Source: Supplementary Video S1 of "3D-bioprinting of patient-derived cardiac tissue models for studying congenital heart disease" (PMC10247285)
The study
The authors turn human induced pluripotent stem cells into heart muscle cells (cardiomyocytes), mix them at high density into a hydrogel bioink (gelatin, alginate, xanthan gum and laminins including laminin-521), print small blocks, crosslink them with UV light and calcium chloride, and follow them in culture for up to 30 days.

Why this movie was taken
It is part of the basic description of constructs printed with the chosen bioink. It is a macroscopic view of one construct with wildtype cells (from a healthy female relative of a patient with hypoplastic left heart syndrome). There is a single panel, with no stain or fluorescent marker and no drug treatment mentioned. Constructs were printed as 4 × 4 × 0.6 mm blocks in three layers. The construct's age, the frame interval, playback speed and scale are not given; there is no clock or scale bar. The fine grid over the picture is probably an artefact of filming a screen (our inference).

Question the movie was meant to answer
Does the printed construct show any movement of its own, and if so, where, how much, and with what timing?

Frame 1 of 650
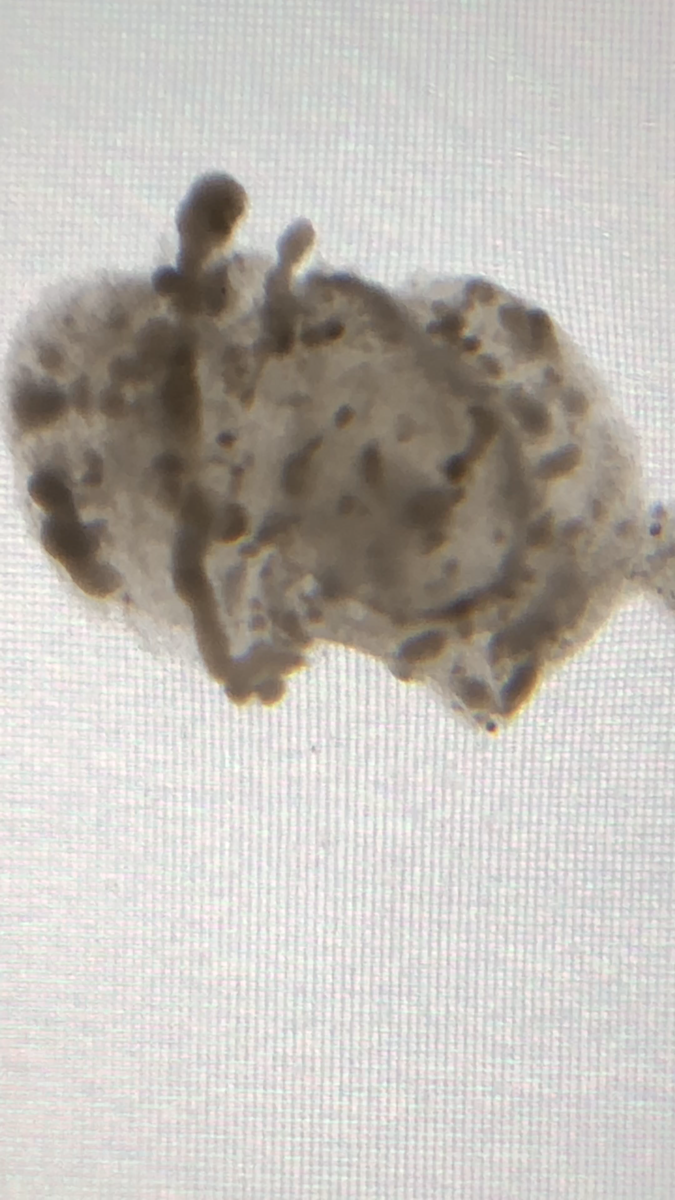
The construct is a block of human iPSC-derived cardiomyocytes printed in a soft gelatin-alginate hydrogel, with laminins that give the cells a surface to grip through integrins. In cardiomyocytes generally, a spontaneous action potential opens L-type calcium channels, calcium released from the sarcoplasmic reticulum activates the sarcomeres, and the cell shortens. Gap junctions pass the excitation on, so a connected cluster beats as one, while gel without cells can separate clusters into independent beaters. The movie asks whether this printed tissue moves by itself, and whether its parts share one rhythm.

The cells are now unevenly distributed: compact, light-blocking clumps and cords, probably dense cell aggregates, sit in paler, more translucent matrix. One long cord crosses the construct and appears to line up with a stalked knob projecting beyond its margin; a smaller knob stands beside it. The outline is rounded and notched rather than square, which suggests handling damage, gel loss or cell-driven compaction, though the age is unknown. The knobs are probably cell aggregates that bulged out of the gel. With a narrow stalk and free tip, they should bend easily and reveal weak forces that the bulk gel would resist. A single frame cannot show whether anything is contracting.

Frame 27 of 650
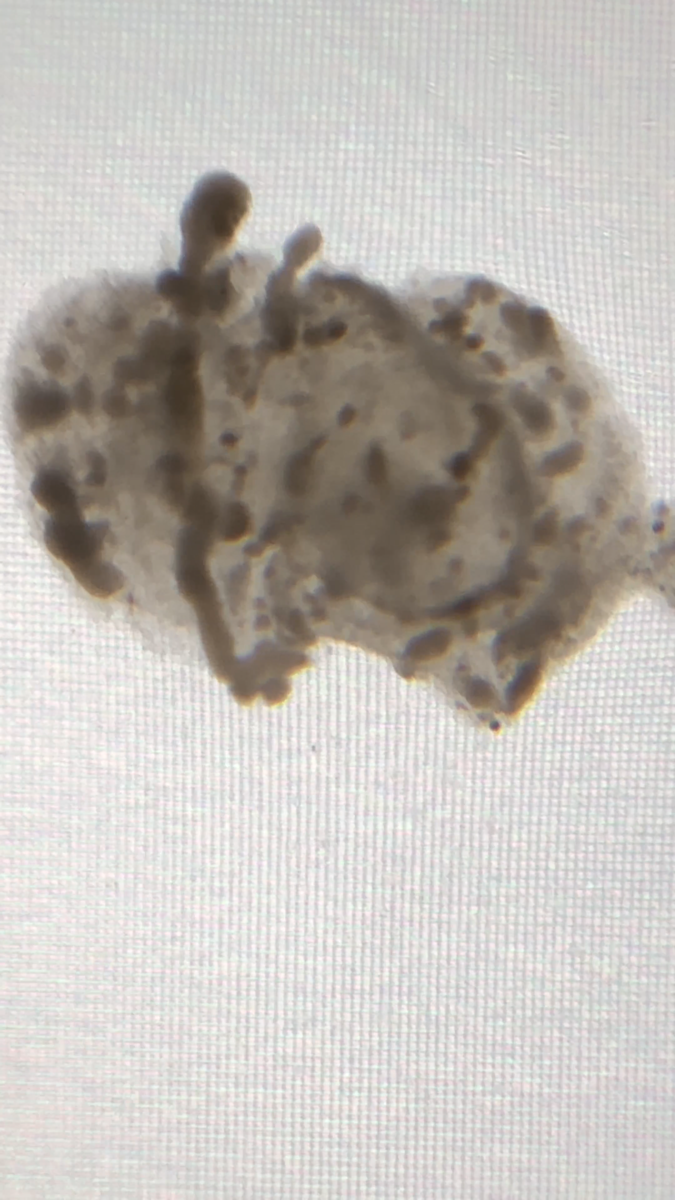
The construct makes its first movement away from the knobs: tissue along the margin opposite them is probably contracting. From about frame 9 the clumps there, the pointed corner and the long cord's lower end slide toward the narrow strand that runs out of view, by about a sixth of the small knob's width, and slow toward the end. The strand's own clump moves less, so some length is lost in between, but part of the motion is a shared pull that could even come from tissue outside the field.

The knobs stay nearly still until about frame 23. The small knob then tips away from its larger neighbour toward the curved marginal cord and dips. Its tip travels much farther than its foot, so it really bends. The large knob follows by less, largely with its base. Cardiomyocytes shortening on one side of the stalk, or in the tissue anchoring it, would swing the tip this way.

Two regions starting about 14 frames apart could be one spreading contraction or two separate pacemakers. Recoil and repetition are still needed.

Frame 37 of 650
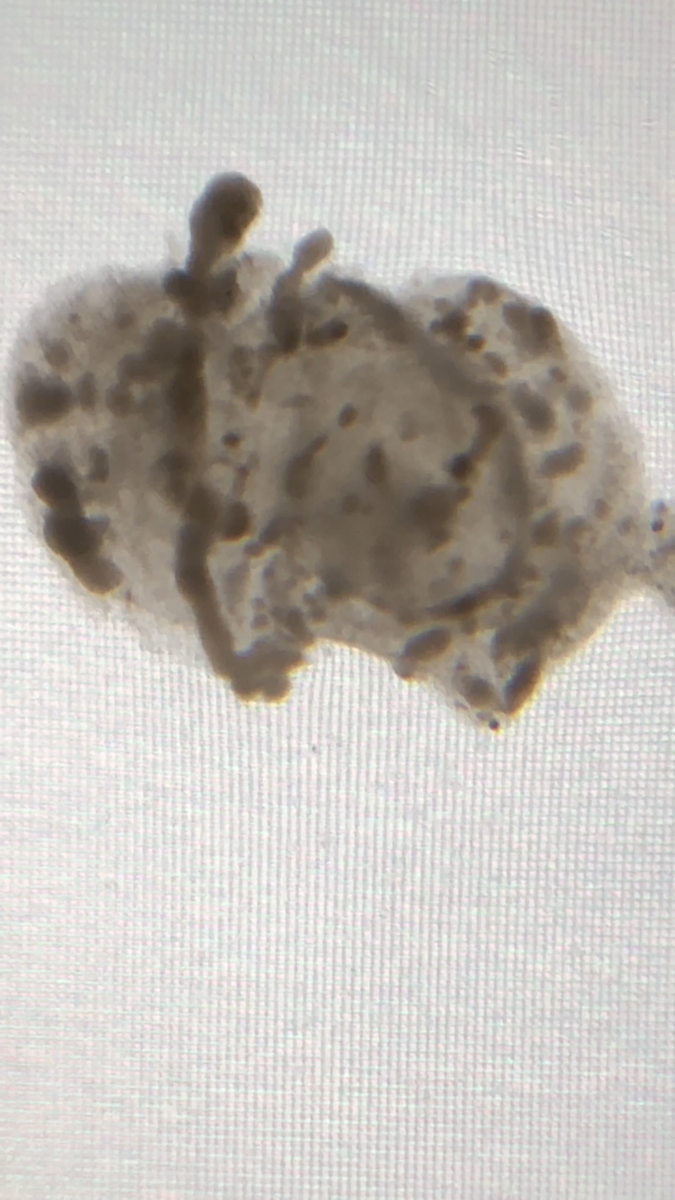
The contraction around the knobs is spreading and still building. Both knobs now lean toward the curved cord along the margin. The small knob is beginning to slow, as expected when shortening cardiomyocytes meet the elastic resistance of the gel, while the large knob keeps moving at a nearly steady pace. The knob bases move the same way by less than the tips, so the anchoring tissue takes part.

The margin beyond the large knob now lifts and shifts inward, reversing a small earlier sag, while clumps past the curved cord follow by less. The small knob's foot draws nearer to its neighbouring clump, and the near end of the curved cord moves toward its farther part. These closing gaps mean the tissue deforms rather than simply drifts, and shortening is probably in or near the curved cord.

Meanwhile the margin opposite the knobs has stopped and begins to slip back as the knobs gain speed. The two regions are therefore out of phase. Shared motion near the knobs may mean electrical coupling or only mechanical towing. The knobs have not yet recoiled.

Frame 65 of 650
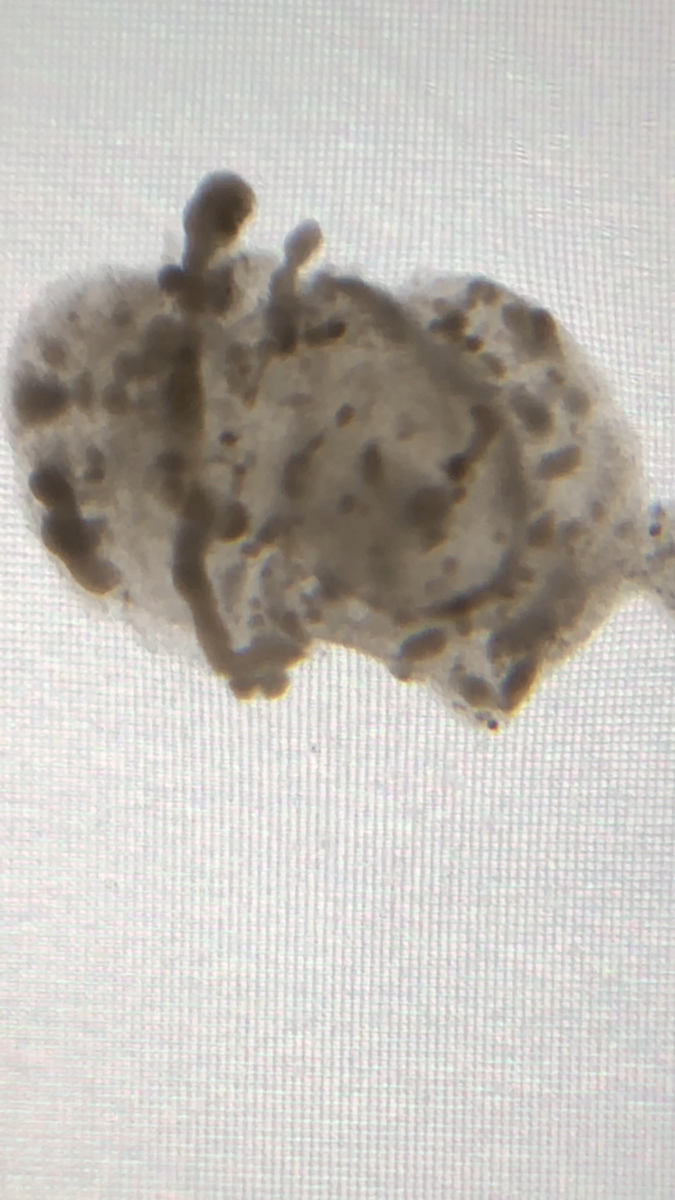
The tissue around the knobs peaks and begins to relax, which supplies the recoil missing so far and makes a heartbeat-like contraction much more likely. The small knob reaches its limit first and starts to rise and straighten; the large knob leans slightly farther before swinging back. The small knob's return takes about twice as long as its inward swing. In cardiomyocytes from human pluripotent stem cells, low SERCA and slow calcium kinetics are typical [PMC4055054] and would slow relaxation, though gel viscosity could do the same. Stretched gel and tissue then probably pull the knobs back.

The long cord's lower end behaves differently: it pulls up toward the middle of the cord, reaches its limit about 10 frames after the large knob, and is still mostly lifted. The cord itself shortens here, so its cells may be activated later, or load may reach them late. The margin opposite the knobs has meanwhile recoiled, and its pointed corner starts to draw in at the end. Different parts of the construct therefore occupy different phases of contraction, although one cycle cannot establish a rhythm.

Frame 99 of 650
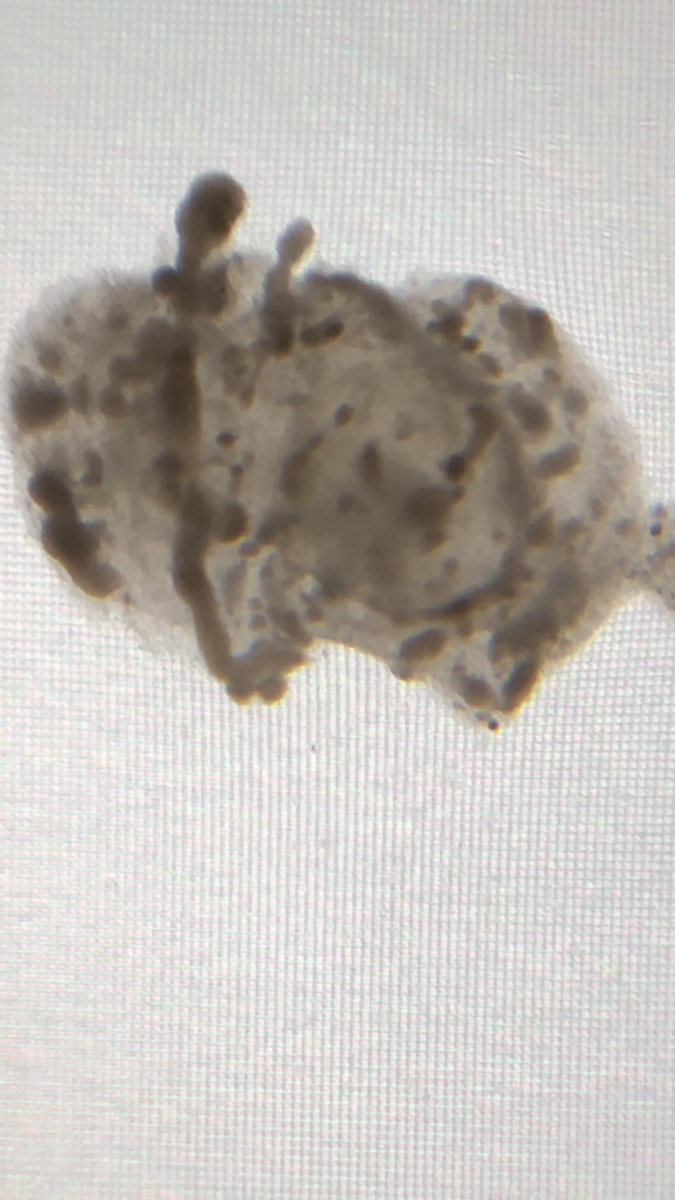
The tissue around the knobs finishes relaxing and then rests, while the pointed corner of the opposite margin makes a contraction of its own. Both knobs cover most of their remaining return early, then hold still. This decelerating recoil fits falling active force, with strained gel and tissue pulling the knobs back against drag. The pause is probably their diastole; in iPSC-derived cardiomyocytes generally, the membrane then drifts back toward threshold, but voltage cannot be seen here.

The pointed corner keeps closing on the tissue between it and the strand until about frame 85, by some three percent of that length, and then lengthens again. The knobs are at or near rest during this, so the corner is not being towed by them; local cardiomyocytes probably shorten on a different schedule.

The margin beyond the large knob settles downward and the long cord's lower end sinks back, completing the regional relaxation. Clumps past the curved cord also return by a small amount. A slight pivot of the floating construct contributes, but cannot explain a change in distance within the corner.

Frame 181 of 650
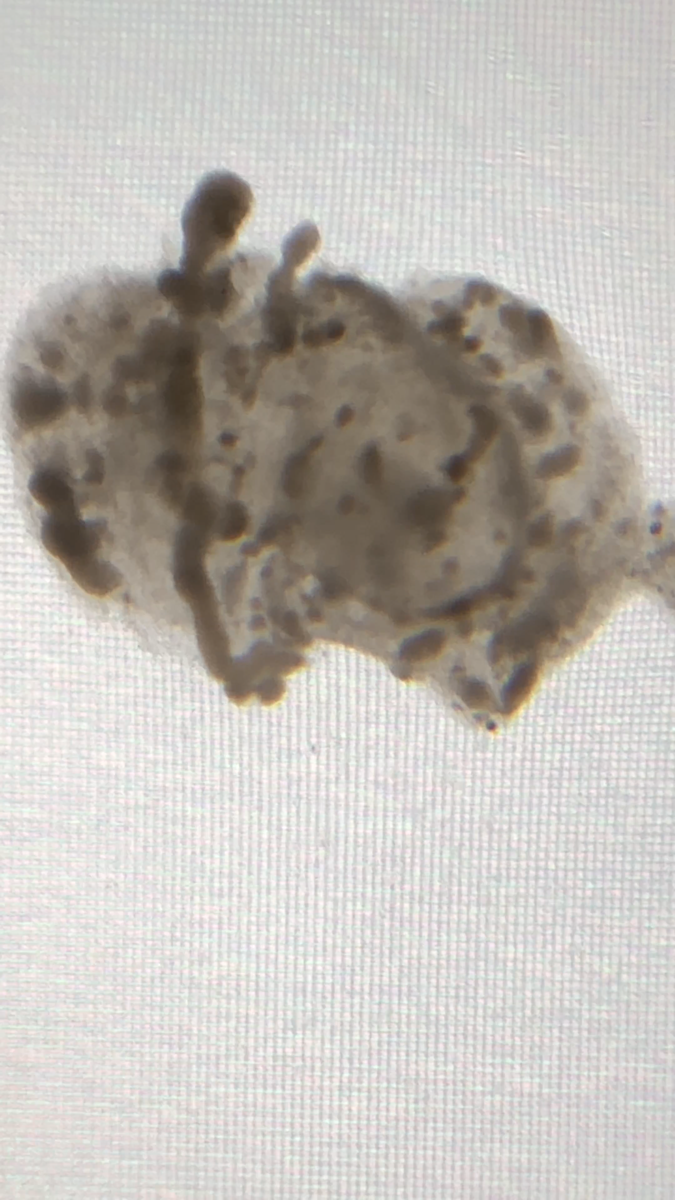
The tissue opposite the knobs contracts a second time while the knobs rest, so the construct has more than one rhythm. From about frame 111 to 155 that margin, the flank beside the strand and the long cord's lower end slide toward the strand and return, peaking near frame 131 at about a sixth of the small knob's width. The knobs barely move, so their tissue is neither driving nor strongly coupled to this beat. The strand shifts the same way by less, so shortening near it, or a pull from tissue out of view, could be the source. This repeats the movement that opened the movie, about 100 frames earlier.

The tissue around the knobs contracts again only late, from about frame 177, leaning both knobs toward the curved cord as before. Its two onsets are about 154 frames apart, with rest filling more than half the cycle. A repeat along the same path argues against a chance current or nudge and suggests spontaneous beating. In iPSC-derived cardiomyocytes generally, slow diastolic depolarization can trigger such beats without outside pacing. The small knob bends well beyond its foot, while the large knob's tip moves nearly twice as far as its base.

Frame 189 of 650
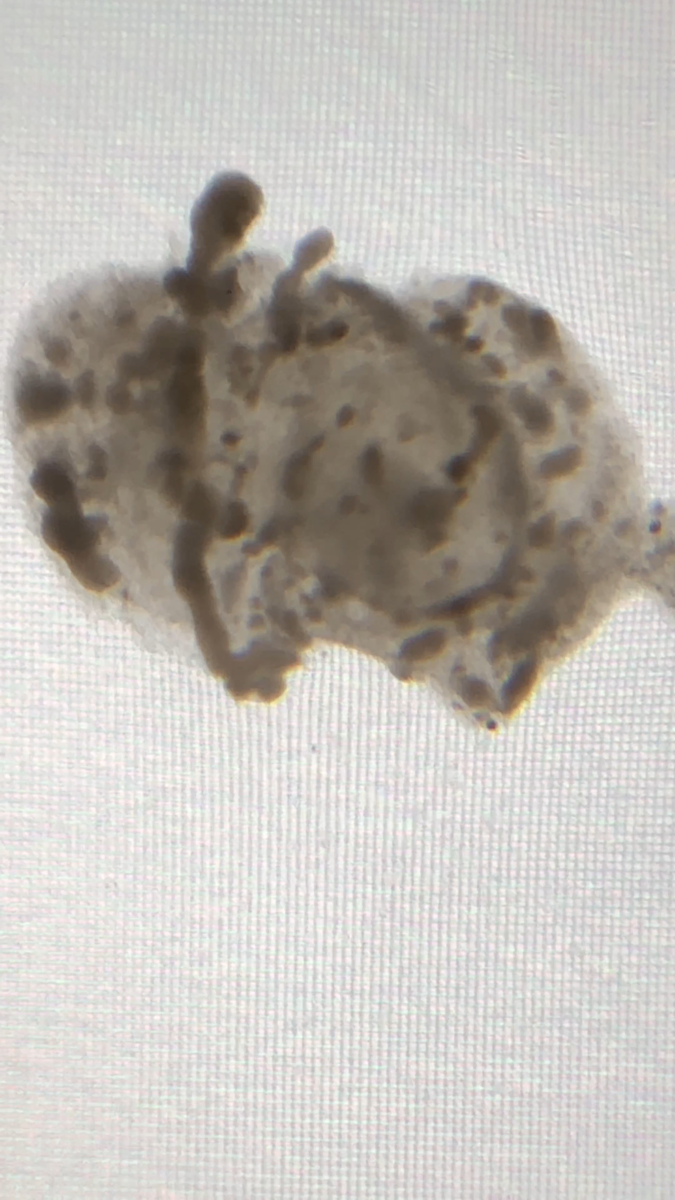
The second contraction around the knobs is nearing its peak, with active shortening now probably almost balanced by stretched gel and tissue. Both knobs swing farther toward the curved cord and begin to slow. This repeats the course of the first beat, fitting a brief calcium release in cardiomyocytes working against an elastic matrix.

The small knob bends most, its tip moving about three times as far as its foot, while most of the large knob's travel is shared by its anchoring clumps.

The margin beyond the large knob is drawn inward and lifts by a similar amount, so inward pull is combined with a pivot. Tissue past the curved cord also shifts toward the strand, by less than the knob side, so the span between them shortens slightly as well as moving together. The clumps may be contracting themselves or being towed.

The clumps and pointed corner of the opposite margin stay almost still, and the long cord's lower end only begins to rise. The region that beat during the knobs' rest is therefore quiet while the knobs contract, which again separates the two rhythms.

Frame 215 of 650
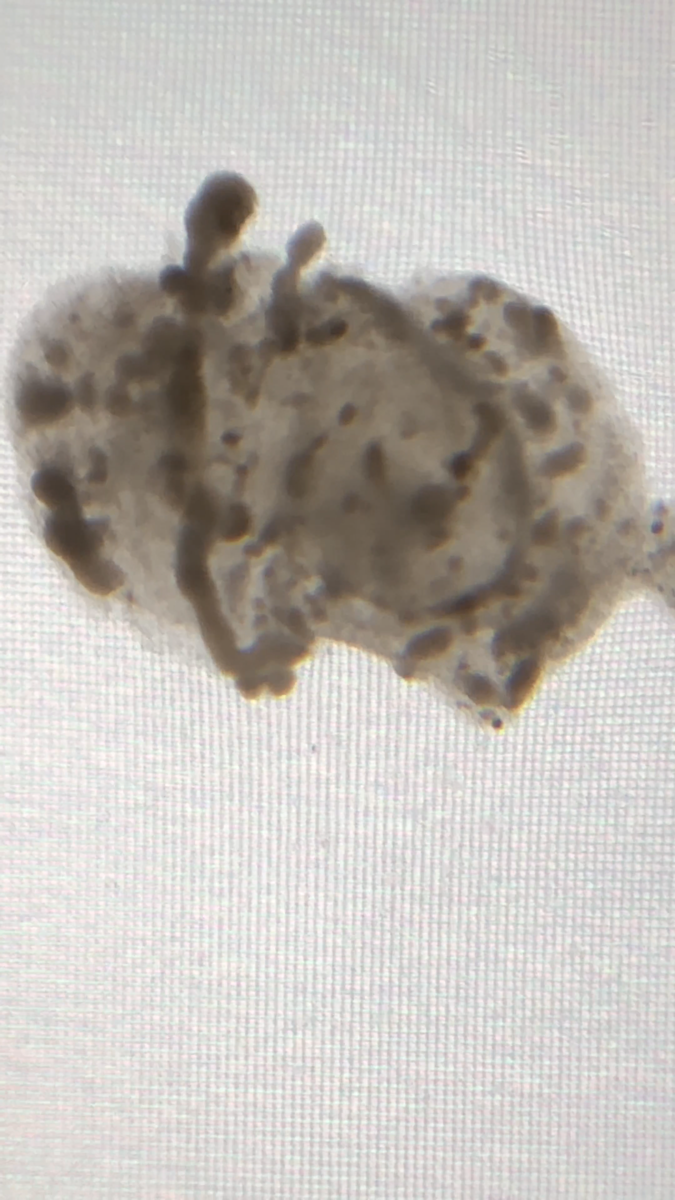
The second contraction around the knobs peaks and begins to relax just as the opposite margin starts a new beat. Both knobs lean a little farther, hold near their limit, then swing back, and the small knob's tip rises and straightens more than its foot returns. The hold probably reflects calcium staying high enough to keep crossbridges cycling against the stretched gel; as calcium is cleared, stored elastic strain restores the tissue.

From about frame 195 the clumps of the opposite margin and the pointed corner move toward the strand, opposite to the knobs' return. A rigid pivot could mimic this, but distances change: the gap between that margin and the strand closes, and the pointed corner shortens on its inner tissue. A regional contraction is more likely.

The long cord's lower end rises strongly and shifts toward the strand, reaching its greatest shortening near frame 213, about 14 frames after the large knob's peak. It follows the knobs late, as in the first beat, so delayed activation along the cord is possible, although slow transfer of load through gel could also delay it. The margin beyond the large knob is only starting to settle.

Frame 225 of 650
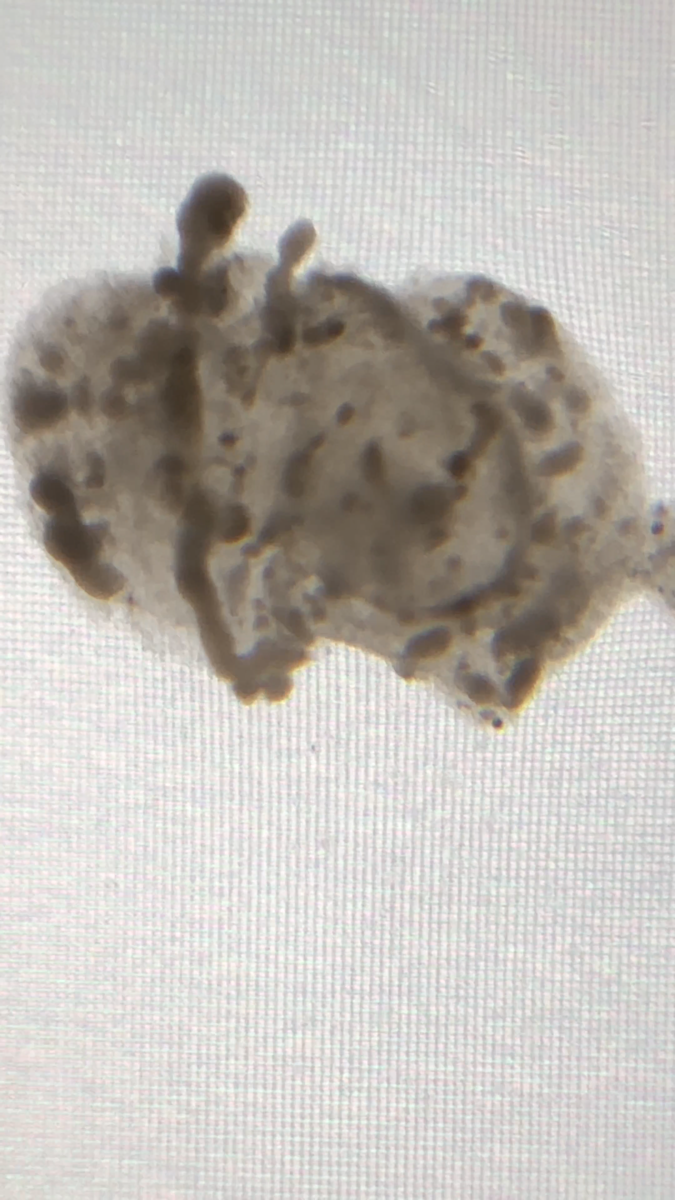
The tissue around the knobs carries its second relaxation nearly to rest, lengthening again as contractile force fades. Both knobs swing away from the curved cord, covering most of the distance early and then slowing. This decelerating return resembles the first beat's: probably calcium is being cleared and crossbridges detach, while strained gel and tissue recoil against drag.

Displacement falls off across the tissue. The large knob's base moves somewhat farther than the small knob's foot and its neighbouring clump, while clumps beyond the curved cord move least. Such a gradient fits real lengthening. The margin beyond the large knob sinks clearly, so a pivot accompanies it.

The opposite margin is meanwhile at its own peak. Its clumps and the pointed corner stay drawn toward the strand, and the corner remains shortened while the knob tissue lets go. Neighbouring parts of one construct are therefore contracted and relaxed at the same moment. This is hard to explain by one synchronous beat and suggests separate activation, or at least long delays, between cell clusters. Shared recoil around the knobs still cannot show which clumps generated their force.

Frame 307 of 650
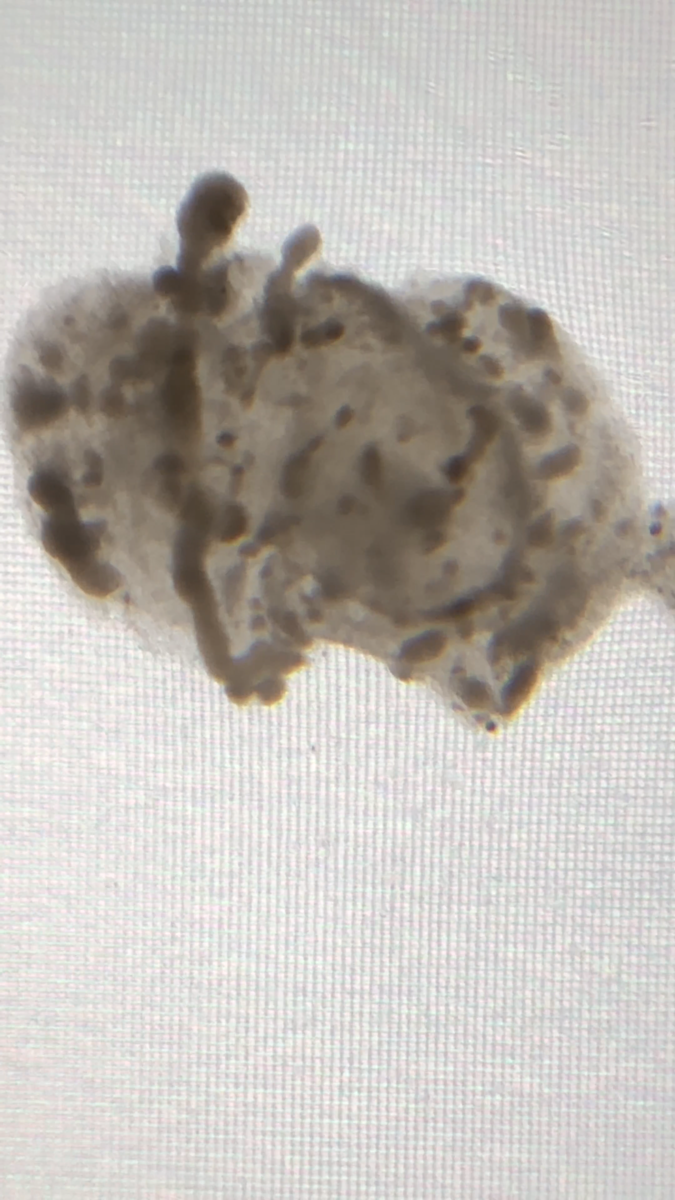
The whole construct relaxes, rests, and then begins a third contraction around the knobs. The opposite margin and pointed corner slide back from the strand early in the interval, completing their own relaxation by about frame 257; the knobs are already at rest. For some 40 frames nothing moves clearly anywhere, a true shared diastole and a useful view of the unstressed tissue.

At the very end the small knob's tip leans toward the curved cord again and dips, while its foot hardly moves. A third movement along the same path strengthens the case for spontaneous beating. This onset comes about 126 frames after the second, compared with about 154 between the first two, so the cycle has shortened, although playback speed is unknown.

The small knob again leads visibly, while the large knob has moved much less. Activation may start near its stalk, or its slender stalk may simply yield first. The opposite margin has not yet clearly moved, so this beat does not begin with a large visible pull from there.

